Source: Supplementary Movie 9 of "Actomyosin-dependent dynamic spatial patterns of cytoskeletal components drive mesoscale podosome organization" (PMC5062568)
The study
The authors film fluorescent cytoskeletal proteins in human monocyte-derived dendritic cells. They study podosomes, small adhesive structures with a dense F-actin core that are grouped in clusters, and map movement of the fluorescent signal with an image-correlation method (twSTICS).

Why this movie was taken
It follows one cell through treatment with 10 µM nocodazole, a microtubule-disrupting drug, and its later washout (labelled in the frames). The cell expresses LifeAct-GFP, which reports F-actin, on a glass-bottom dish at 37°C. Top: confocal LifeAct-GFP, shown as a 10-frame moving average. Bottom: twSTICS vector map over the image with immobile signal filtered out; arrows give direction, and their size and colour give speed (blue slow, red fast). The colour scale maximum is not constant (0.61 µm/min in the first frame, 0.71 in the last). The recording was analysed as three separate series. Frames 15 s apart; printed clock 0 to 62 min. Scale bars 10 µm.

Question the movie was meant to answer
How do the podosomes and the F-actin flow change, in place, direction and speed, during the drug treatment and after its removal?

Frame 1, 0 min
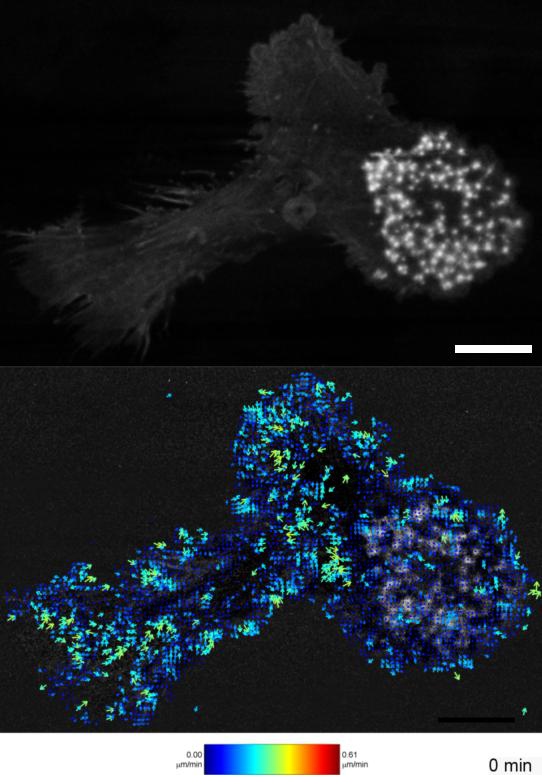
This dendritic cell grips the glass with podosomes, each a dense, Arp2/3-branched F-actin core surrounded by adhesion proteins such as integrins, talin and vinculin. In other work, actomyosin filaments radiate from the cores and link neighbours, so a cluster can behave as one mechanical network while individual cores turn over within minutes. Microtubules reach into such clusters, delivering cargo and influencing podosome turnover. They also restrain contractility: depolymerising them typically releases GEF-H1, which activates RhoA and myosin II. Nocodazole therefore tests whether microtubules keep the cluster in place and its actin flow orderly, and washout tests whether any change reverses.

No drug label is shown yet, so this is the baseline. The cell has concentrated its podosomes in one broad, rounded lobe, where LifeAct marks many discrete cores around a sparser centre. The other two extensions hold only diffuse actin, fine fibres and thin edge spikes, possibly retraction fibres on the long arm. Mobile actin around the cores moves mostly slowly, with a few faster patches, while flow of roughly 0.2 to 0.35 µm/min is commoner in the podosome-free extensions and cell body. Neighbouring vectors often agree locally, but no single direction dominates the cell, so there is no sign of cell-wide streaming or a cluster moving as a unit.

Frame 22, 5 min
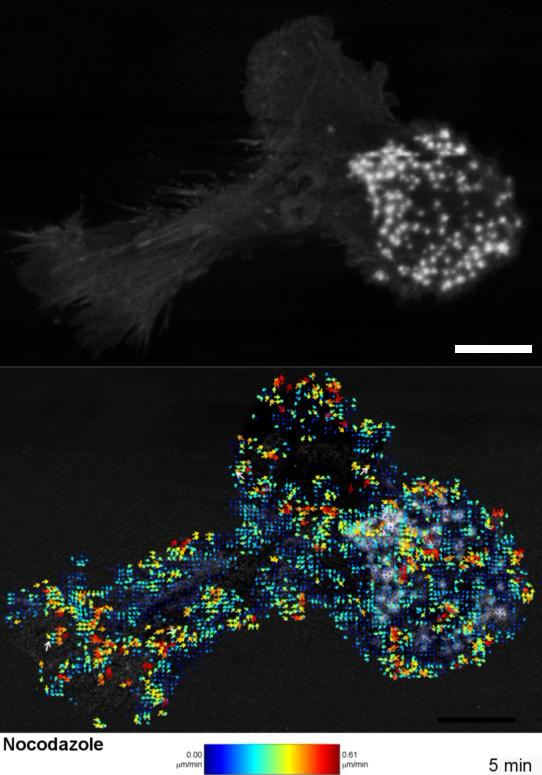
The cell's actin map speeds up while the cell stays spread, and the podosome cluster shifts its weight toward the cell body. Between about 4 and 4.5 min many vectors pass 0.4 µm/min on the unchanged scale, and the mean speed around the cores, until now the slowest region, roughly doubles. Neighbouring patches still point in different directions, so this is agitation rather than cell-wide streaming.

Cores crowd the cluster's body-facing edge, which extends roughly 2 µm toward the cell body, while the middle of the lobe loses about a third of its cores. Their total hardly changes and most keep their places to within about 0.2 µm, so uneven turnover explains this better than sliding; only at the crowded corner could a real shift of a micron or more pass for new assembly. The lobe's outer margin hardly moves.

The step appears in every region at once, just before the label at 5 min, and LifeAct brightness dips and recovers across the whole cell over the same minutes. A brief disturbance or focus change as drug was added, spread backward by time averaging, is therefore the likeliest cause. Microtubule loss raising RhoA–myosin II tension remains possible, but neither is imaged.

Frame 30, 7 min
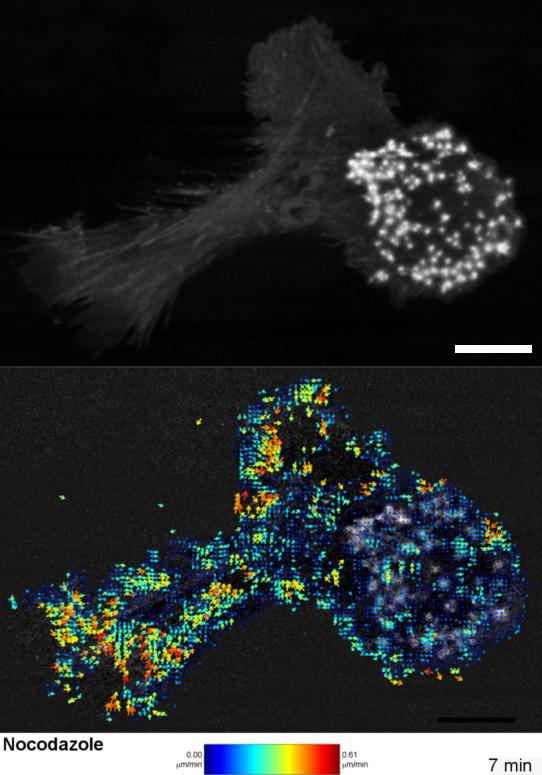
The podosome network returns to slow movement while cores continue to turn over unevenly. Fast flow among the cores stops almost from one map to the next at about 6.5 min, leaving mainly slow flow with scattered moderate patches. It lasted about as long as one ten-frame analysis window, as expected if a single brief jump, probably during drug addition, was counted in every map that contained it. The podosome-free extensions behave differently: they stay at about twice their first-minute speed, with many vectors around 0.3 to 0.5 µm/min and neighbours agreeing more over short distances, but there is still no cell-wide stream. Their faster flow may therefore be a real response, although their signal is weak.

The middle of the lobe keeps thinning while the body-facing side gains cores, leaving a ring-like cluster with nearly as many podosomes as before. Most cores stay in place, so loss in the centre and assembly at the edge explain the ring better than sideways movement. The long arm's tip and thin spikes draw back slightly, which fits rising RhoA–myosin II contractility, though myosin is not imaged.

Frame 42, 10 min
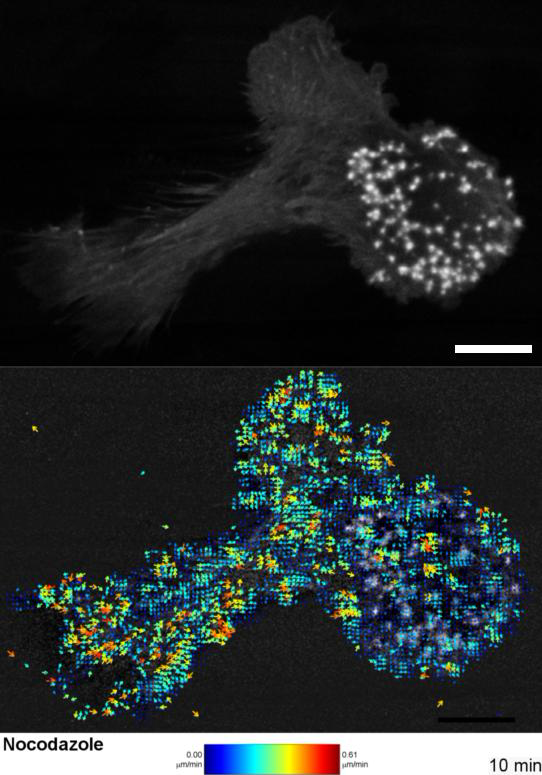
The cell appears to be building contractile-looking actin bundles while its podosome cluster begins to loosen. LifeAct resolves more fine fibres running from the long arm into the cell body and the upper extension, and actin fills the rounded actin-poor spots in the body. RhoA–myosin II activation after microtubule loss would probably do this; a slight focus shift toward the glass could also contribute.

The crowded body-facing corner thins into separate cores and the actin-poor area inside the ring widens, and the group on the lobe's side away from the upper extension now looks almost as prominent. The body-facing cores are still the densest and brightest, and the cluster has lost fewer than a tenth of its cores overall. Survivors stay where they were and the lobe's margin barely moves, so the cluster is opening by uneven loss and weakening of cores, not by sliding.

Cluster flow stays mostly slow, apart from small patches above 0.4 µm/min near the sparse centre from about 9 min. The upper extension's fast patches break up into widespread moderate flow, still without a common direction.

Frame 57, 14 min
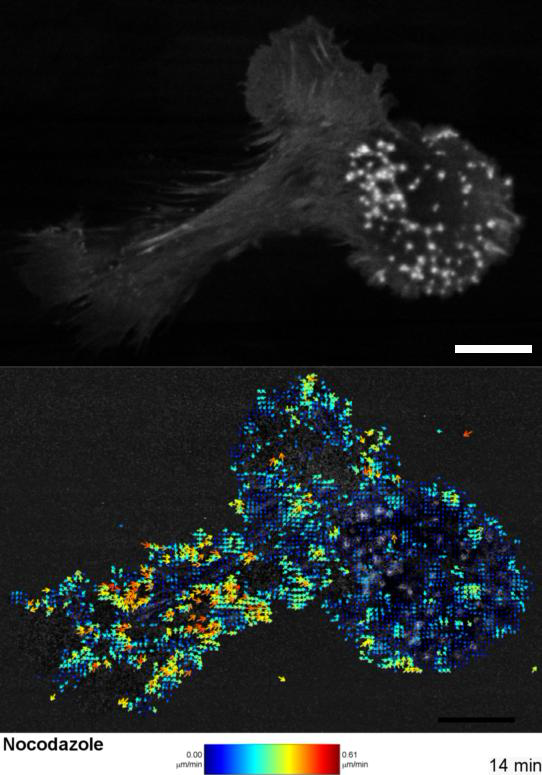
The cell keeps building actin bundles while podosomes slowly disappear. Thick, short fibres now stand out near the tip of the upper extension, and a brighter cable runs along the long arm. The bundles strengthen over several minutes while the remaining cores stay sharp, so a focus shift is a less likely cause. RhoA–myosin II activation after microtubule loss would probably build them, though neither protein is imaged.

The podosome cluster loses cores gradually, most of all in its middle and along the lobe's outer side, and its empty centre widens. The body-facing cores hold together best and remain the densest group, with the side away from the upper extension losing only a few. The surviving cores barely move and neither does the lobe's margin, still favouring selective loss over sliding.

Flow slows slightly across the cluster and, more clearly, in the upper extension, perhaps because its bundled actin is better anchored. The long arm keeps fast, locally aligned patches beside its slower cable, without cell-wide streaming.

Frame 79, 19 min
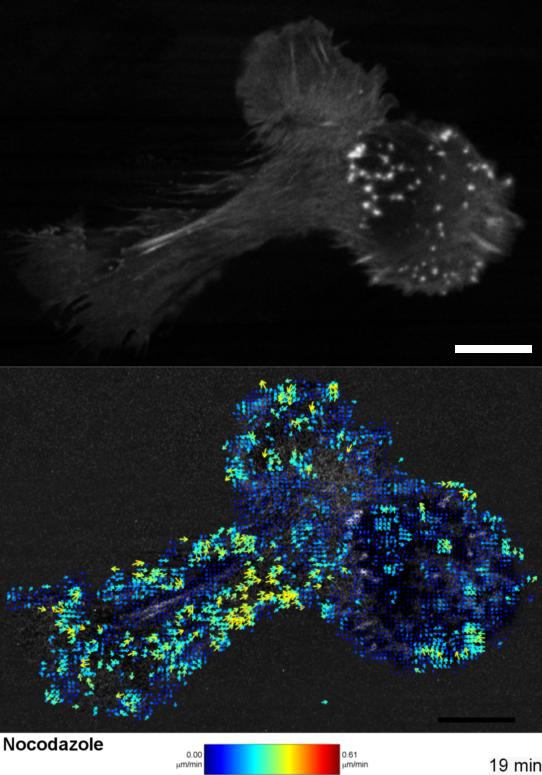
The cell is now dismantling its podosome cluster outright. Losses speed up from about 16 min: the body-facing group, which had held together best, falls from about 26 cores to about 15, while many others survive as smaller points near the lobe's rim. The lobe keeps its outline, so it remains attached while cores disappear rather than sliding away.

Meanwhile, short, thick bundles strengthen at the lobe's outer edge, and the long arm's cable brightens, so bleaching cannot explain the core loss. In other work nocodazole dissolves podosomes in human monocytes and macrophages and enlarges focal adhesions, an effect on adhesions that depends on Rho (PMC13297140); a switch of that kind is probably happening here, though no adhesion protein is imaged.

Flow around the cores stays mostly slow, apart from brief faster patches near 16 min. The upper extension speeds up slightly again at 15–17 min, so the slowing I linked to anchored bundles was temporary. By 19 min, flow above 0.5 µm/min has almost vanished, leaving moderate patches mainly in the long arm, still without cell-wide streaming.

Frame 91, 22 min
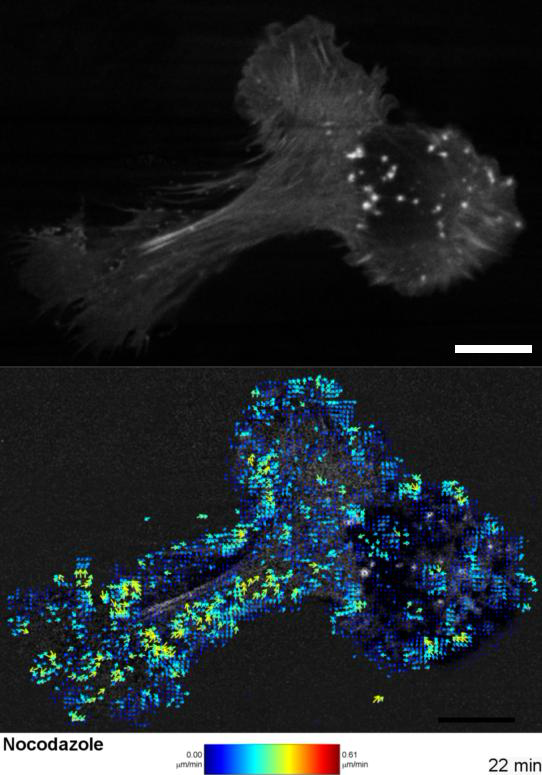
The cell now clears podosomes from the part of the lobe farthest from the upper extension. The small cores along that rim shrink and vanish one after another, nearly all gone by 22 min, while scattered cores persist on the body-facing side and along the rest of the rim. These survivors stay sharp and largely in place, so the cores are being lost selectively rather than being swept together or bleached.

The emptied margin stays spread and carries diffuse F-actin with short, edge-directed bundles; the upper extension's fibres also become clearer. This supports the switch from podosomes to contractile bundles, probably ending in focal adhesions.

Flow along the clearing rim quickens to roughly 0.4 µm/min around 20–21 min, then slows, perhaps as its actin reorganises; movement around the remaining cores is mostly slow. The fast patch where the long arm joins the body also weakens, leaving mostly moderate flow outside the cluster, still without a common direction.

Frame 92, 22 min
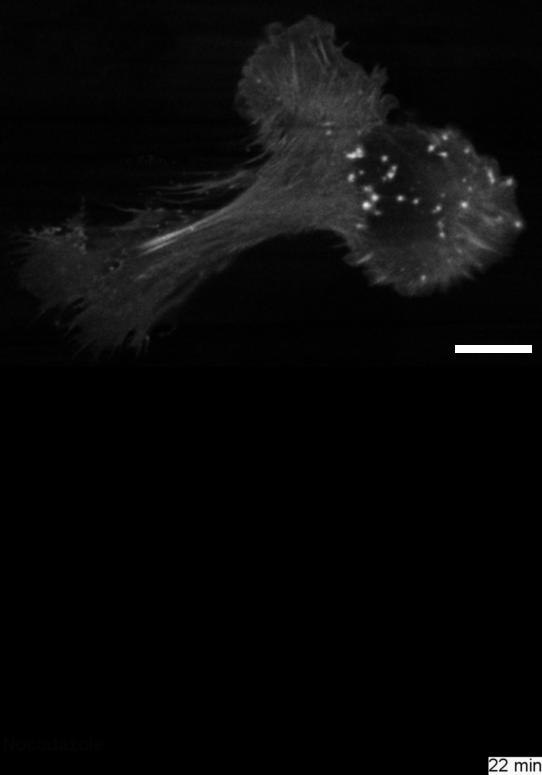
The cell does not visibly change at this point. The same scattered podosome cores persist on the lobe's body-facing side and along parts of its rim, and the long arm's cable and the upper extension's bundles stay where they were. The partly dismantled cluster is therefore stable over this very short step, as expected if cores disappear over minutes.

The flow map is blank because one of the three separately analysed series has probably ended here, so its absence does not mean that F-actin has stopped moving. The nocodazole label has also faded out, but no washout label has appeared, so this is not evidence that the drug has been removed or that microtubules are regrowing. Flow speeds after the break need to be read against whatever scale that series uses.

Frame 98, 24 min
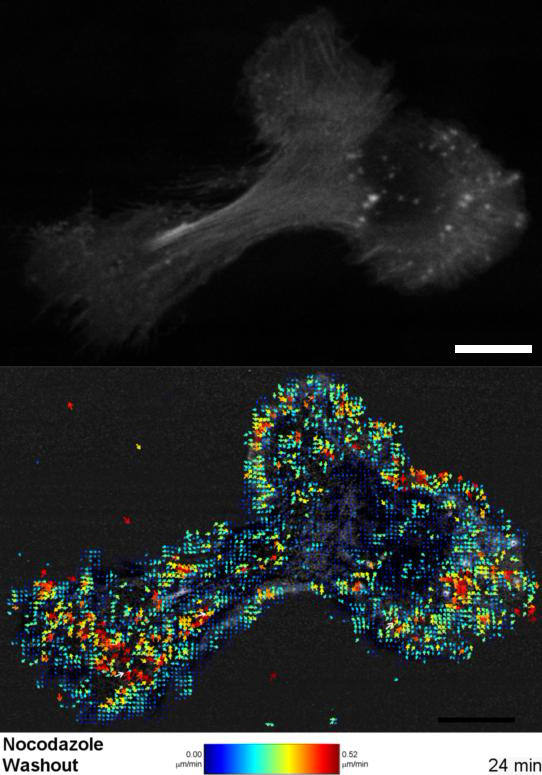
The drug is now being washed out, but the podosome cluster has not visibly recovered. Most body-facing cores fade, leaving one bright spot and a few faint ones, while a loose group of cores stands out on the lobe's outer side. This probably combines continued turnover with selective survival or new assembly. The image softens in the lobe, arm and upper extension together over this minute or two, probably a focus disturbance during the medium exchange, so I would not read the fading as the true rate of loss.

The lobe stays spread, and the long arm's cable persists, so contractile organisation has not collapsed. Microtubules may be starting to regrow, lowering RhoA–myosin II activity, but neither is imaged.

This series' scale stops at 0.52 µm/min. Flow of about 0.4 to 0.5 µm/min appears in the long arm, beside the outer cores and along the rim near the upper extension, while the body and lobe centre are slow. Because the map coincides with the blurred images, the arm's fast vectors may be apparent movement from the disturbance rather than acceleration, and flow still lacks a common direction.

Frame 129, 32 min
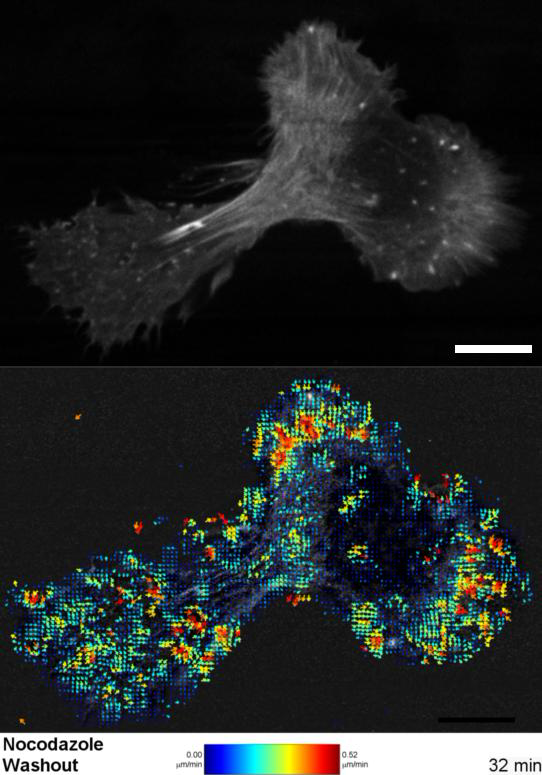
The cell keeps losing podosomes and strengthens its contractile-looking actin despite washout, so recovery has not begun. The loose outer group noted at 24 min dwindles and the last bright body-facing core fades by 32 min, leaving small scattered cores, several of them faint and in the lobe's dark centre, and a brighter pair near the rim beside the upper extension. That outer group was therefore not the start of lasting reassembly.

Long radial bundles now fringe the lobe's outer margin, body fibres sharpen, and the upper extension narrows on its arm-facing side, losing about a tenth of its area. Sharper focus accounts for the clarity of the first minute or two, but not for the later bundle growth and retraction. RhoA–myosin II tension probably outlasts the drug while microtubules regrow. Small actin puncta also appear across the long arm, their identity unclear.

On the same scale, the arm's fast flow at 24 min falls by almost half within a minute, as expected of a brief disturbance, and flow nearly stops in the podosome-poor lobe centre. It concentrates along the bundle-rich outer rim, where neighbouring vectors agree until about 30 min before breaking into patches, and quickens in the upper extension from 29 min. This probably reflects actin turnover and myosin pulling at the edges.

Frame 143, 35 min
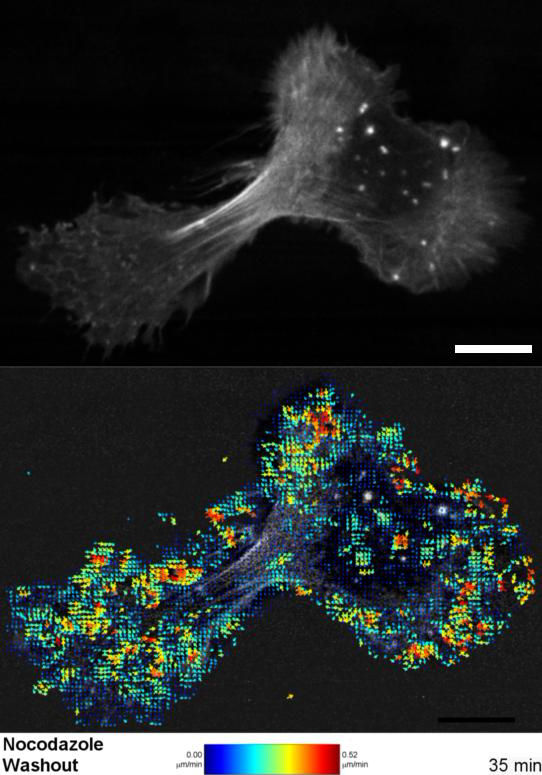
The cell begins rebuilding podosomes, the first clear sign of recovery after washout. From about 33 min, compact F-actin cores appear or strengthen in the depleted lobe centre beside the upper extension, and by 35 min several are bright, along with one of the pair near the rim. They brighten at separate spots over a minute or two, some of them from faint cores already there, so local Arp2/3-driven assembly is more likely than an old cluster sliding in. Falling RhoA–myosin II activity as microtubules regrow would probably permit this, though neither is imaged.

The lobe's radial bundles soften as cores return, consistent with a local reversal of the earlier switch. Elsewhere contractile-looking actin is still building: the bundles where the long arm joins the body brighten by more than half, even as the cable farther along the arm dims slightly, and the upper extension keeps drawing in on its arm-facing side. The cell is therefore not simply relaxing as a whole when podosomes return.

On the unchanged scale, small patches of locally aligned flow dot the otherwise still lobe centre, probably small cores shifting or forming. The brightest cores barely move, suggesting firm anchorage. The rim, upper extension and arm remain faster, without a common direction.

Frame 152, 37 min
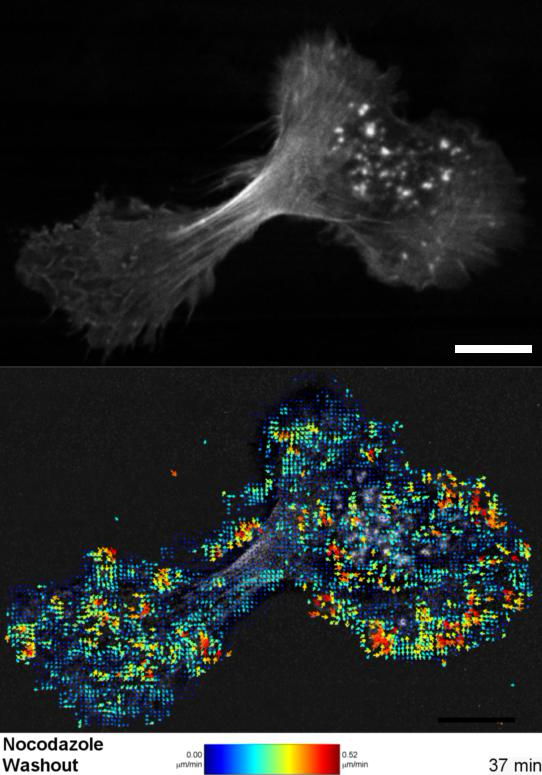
The cell now reassembles a podosome cluster rather than isolated cores. In about two minutes the lobe centre goes from roughly a dozen bright cores to a few dozen closely spaced ones. New cores appear between and beside bright ones that stay put, so local Arp2/3-driven assembly, perhaps seeded near existing podosomes, fits better than cores gathering from elsewhere. The bright cores on the rim away from the upper extension fade meanwhile, concentrating podosomes centrally.

The lobe's radial bundles soften further, but bundles where the arm joins the body reach their brightest yet and the upper extension goes on shrinking. Actin may be passing from bundles to podosomes within the lobe, yet tension has probably not fallen across the whole cell. Local relief of RhoA–myosin II activity as microtubules regrow is one explanation, though neither is imaged. Near the arm's tip, faint winding F-actin ridges become recognisable among the puncta.

On the unchanged scale, the formerly still centre fills with slow-to-moderate flow among the cores, with faster patches along the cluster's body-facing and lower borders. Some of this may be cores assembling rather than travelling. The upper extension slows, while the lobe's rim stays fast; no common direction emerges.

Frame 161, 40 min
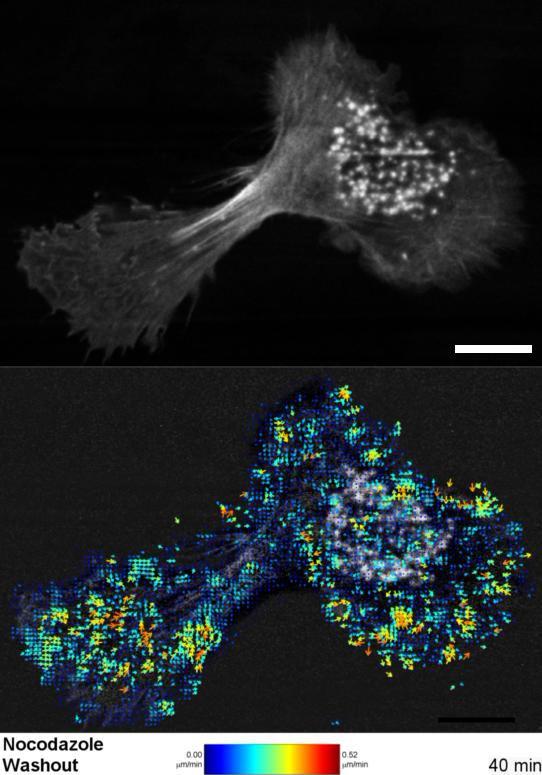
The cell completes a compact podosome cluster within about three minutes. The few dozen cores at 37 min become roughly ninety, closely packed and more even in size, with most of the filling-in between 38 and 39 min. New cores fill gaps inside and around the existing group instead of streaming in from the rim, which supports local Arp2/3-driven assembly. The cluster gains a sharp border, while the lobe's outer zone keeps diffuse F-actin and faint radial fibres. The straight streak across the cluster is probably a scan artefact, not an actin cable.

On the unchanged scale, flow among the cores briefly quickens in patches around 38–39 min, then turns mostly slow by 40 min, probably as assembly gives way to an anchored, linked network. The fastest rim patches also fade, leaving moderate flow there. The upper extension stops shrinking, which fits falling RhoA–myosin II tension as microtubules regrow, though neither is imaged; however, the bundles where the arm joins the body have hardly dimmed, so podosomes can return before those bundles relax. The arm keeps scattered faster patches, without a common direction.

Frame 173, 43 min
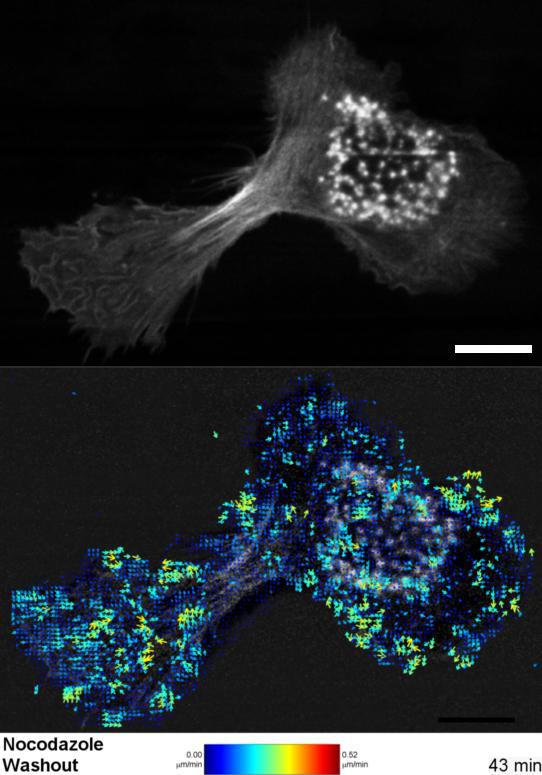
The rebuilt podosome cluster now matures and widens without adding many cores. The number stays near ninety while the occupied area grows by roughly a fifth, mainly on the side away from the upper extension. Outer cores brighten and crowd into an almost continuous band, especially toward the upper extension and along the body-facing side, while the middle keeps smaller, sparser cores. The even packing I described at 40 min was therefore transient, and the cluster again approaches the ring-like layout seen early on. Most tracked cores stay in place, so uneven growth and turnover explain this better than outward migration.

On the unchanged scale, flow slows across the cell: patches above about 0.4 µm/min largely disappear. A brief faster zone along the cluster's lower border around 41–42 min also subsides, probably local assembly or rearrangement before cores anchor.

The lobe's radial fibres fade further, consistent with falling RhoA–myosin II tension, though the bundles where the arm joins the body stay bright. Meanwhile, the winding F-actin ridges in the arm, faint at 37 min, lengthen and spread in place of short straight fibres, possibly as membrane folds or ruffles. The arm's flow falls to mostly slow and has no common direction.

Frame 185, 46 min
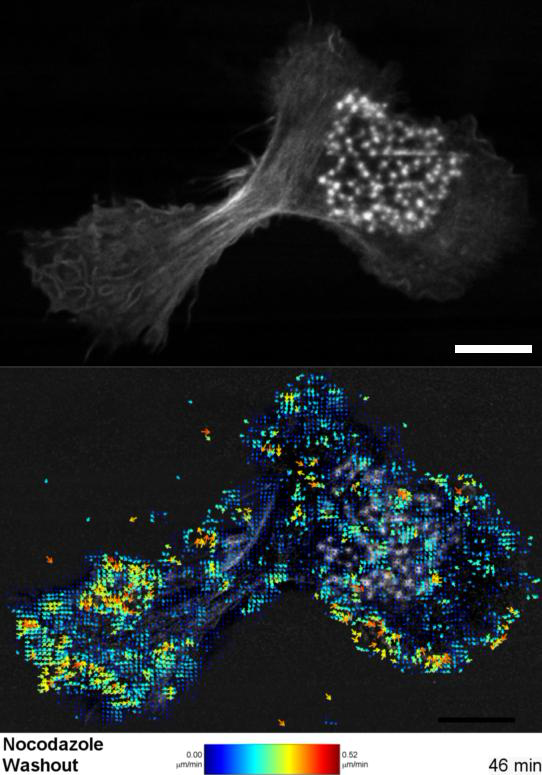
The podosome network evens out its spacing while actin at the cell's margins becomes more active. Most of the crowded outer band breaks into separate podosomes between about 44 and 45 min, and the sparse middle fills with brighter cores, so the ring I described at 43 min was not a settled layout; only the group next to the upper extension stays crowded. The cluster keeps its place, so local turnover and small shifts of linked cores explain this better than movement of the whole cluster.

From about 45 min, flow above 0.35 µm/min spreads first along the lobe's body-facing lower edge and then through the long arm on the unchanged scale, so the earlier slowing was temporary. Cluster flow stays slow to moderate. The lobe's edge advances by up to about 0.8 µm and ruffles, while the arm's winding ridges form bolder loops near its tip. Renewed protrusion, perhaps Rac-driven as microtubules regrow and contractility falls, would fit both. The bundles where the arm joins the body begin to dim, several minutes after the podosomes returned. Flow directions still differ between regions.

